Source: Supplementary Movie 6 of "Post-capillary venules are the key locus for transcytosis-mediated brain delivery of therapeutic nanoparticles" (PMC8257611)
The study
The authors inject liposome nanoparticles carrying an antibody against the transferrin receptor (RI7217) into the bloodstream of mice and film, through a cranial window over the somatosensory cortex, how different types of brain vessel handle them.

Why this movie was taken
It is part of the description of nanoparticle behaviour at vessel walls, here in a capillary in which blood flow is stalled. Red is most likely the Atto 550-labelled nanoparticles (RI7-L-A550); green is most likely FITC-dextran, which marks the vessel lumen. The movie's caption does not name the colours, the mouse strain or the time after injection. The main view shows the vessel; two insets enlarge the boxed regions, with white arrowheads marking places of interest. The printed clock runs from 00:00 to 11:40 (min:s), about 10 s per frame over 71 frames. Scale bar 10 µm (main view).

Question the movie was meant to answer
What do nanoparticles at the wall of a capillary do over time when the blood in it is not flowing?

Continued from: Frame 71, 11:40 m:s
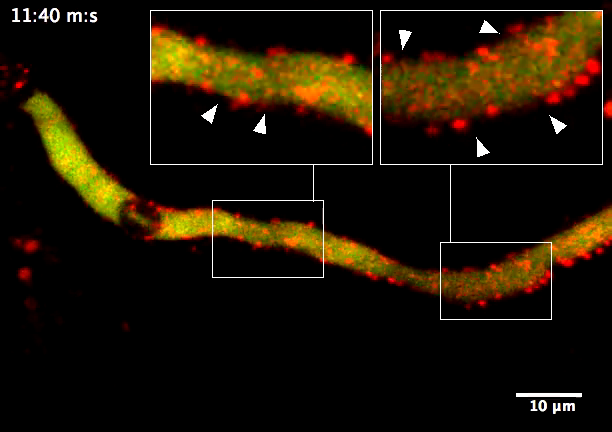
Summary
Brain capillary endothelial cells display transferrin receptors, which can capture RI7217-bearing nanoparticles and internalise them. At 00:00, puncta already line both walls of a lumen holding FITC-dextran plasma and a probable erythrocyte. The blood is stalled but not motionless. A small, changing pressure difference pushes the erythrocyte back and forth from the first minute, with a retreat and return between 01:30 and 03:00, a jump of about 10 µm by 05:40, and repeated reversals between 07:40 and 08:50. The phrase "without net flow" is too strong: the cell ends about 16 µm nearer the boxed segments, most of it gained by 04:20, a net creep of about 0.02 µm/s. A second dye-excluding cell appears briefly at 09:10 and follows in at 11:30-11:40, apparently carrying nanoparticles.

The endothelium keeps most of its puncta, but several of those by the arrowheads move along the wall by about 1-2 µm over minutes while close neighbours stay fixed. Several apparent losses reversed, favouring focus changes over detachment; at least one, on the left segment's lower wall after 09:00, did not.

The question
Largely answered. In nearly stalled blood, most wall-associated nanoparticles stay on or in the endothelium for almost 12 minutes, and some keep moving along it. In the left segment, the punctum at the second arrowhead slides away from its neighbour by 01:00, returns by 02:00 and, between 07:50 and 10:00, travels about 1.4 µm to join it. In the right segment, the one by the lower left arrowhead goes back and forth by about 1 µm (compare 01:00, 04:00, 08:10 and 10:40), the one by the upper left drifts over 1 µm between 05:00 and 09:00, a small one by the lower right glides about 1.3 µm into a cluster by 03:00, and the one by the upper right separates into two by 05:20.

These movements do not follow the erythrocyte's steps, so plasma drag is an unlikely cause. I saw no proven detachment or entry into brain tissue. The movie cannot separate surface-bound from internalised particles, exclude rare or slow crossing, or show what stalling changes, because it has no flowing control in the same capillary.

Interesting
Mobile and fixed particles sit side by side. The squared displacement of the mobile ones keeps growing with time, as for slow diffusion at roughly 0.001-0.002 µm²/s, while nearby fixed ones mostly level off. I am fairly sure of the difference and unsure of its cause: freely diffusing against anchored receptors, or particles on the surface against those in endosomes. Faster volumetric tracking with a pH-sensitive label or an endosome marker, with and without dynamin inhibition, would help.

The blood column reverses repeatedly. Arteriole tone or neighbouring flow may shift a nearly balanced pressure. The reversals are certain, their cause is not. Line scans of this capillary alongside arteriole diameter would test it. If the incoming cell is a leukocyte, as its nanoparticle cargo suggests, it might also contribute to the stall; a leukocyte marker would tell.

FITC-dextran shows no obvious leak, yet spots near and well outside the vessel are present from 00:00 and are not static: one about 1 µm outside the lumen moves about 1.3 µm between 03:20 and 04:20, and another far from it shifts slowly by about 1-1.5 µm and brightens. They could be nanoparticles in pericytes, perivascular cells, another vessel or tissue after an earlier crossing; pure static autofluorescence is less likely for the moving ones. I am fairly sure they move, not of their identity. Pre-injection imaging, z-stacks, non-targeted liposomes and cell markers would distinguish these.

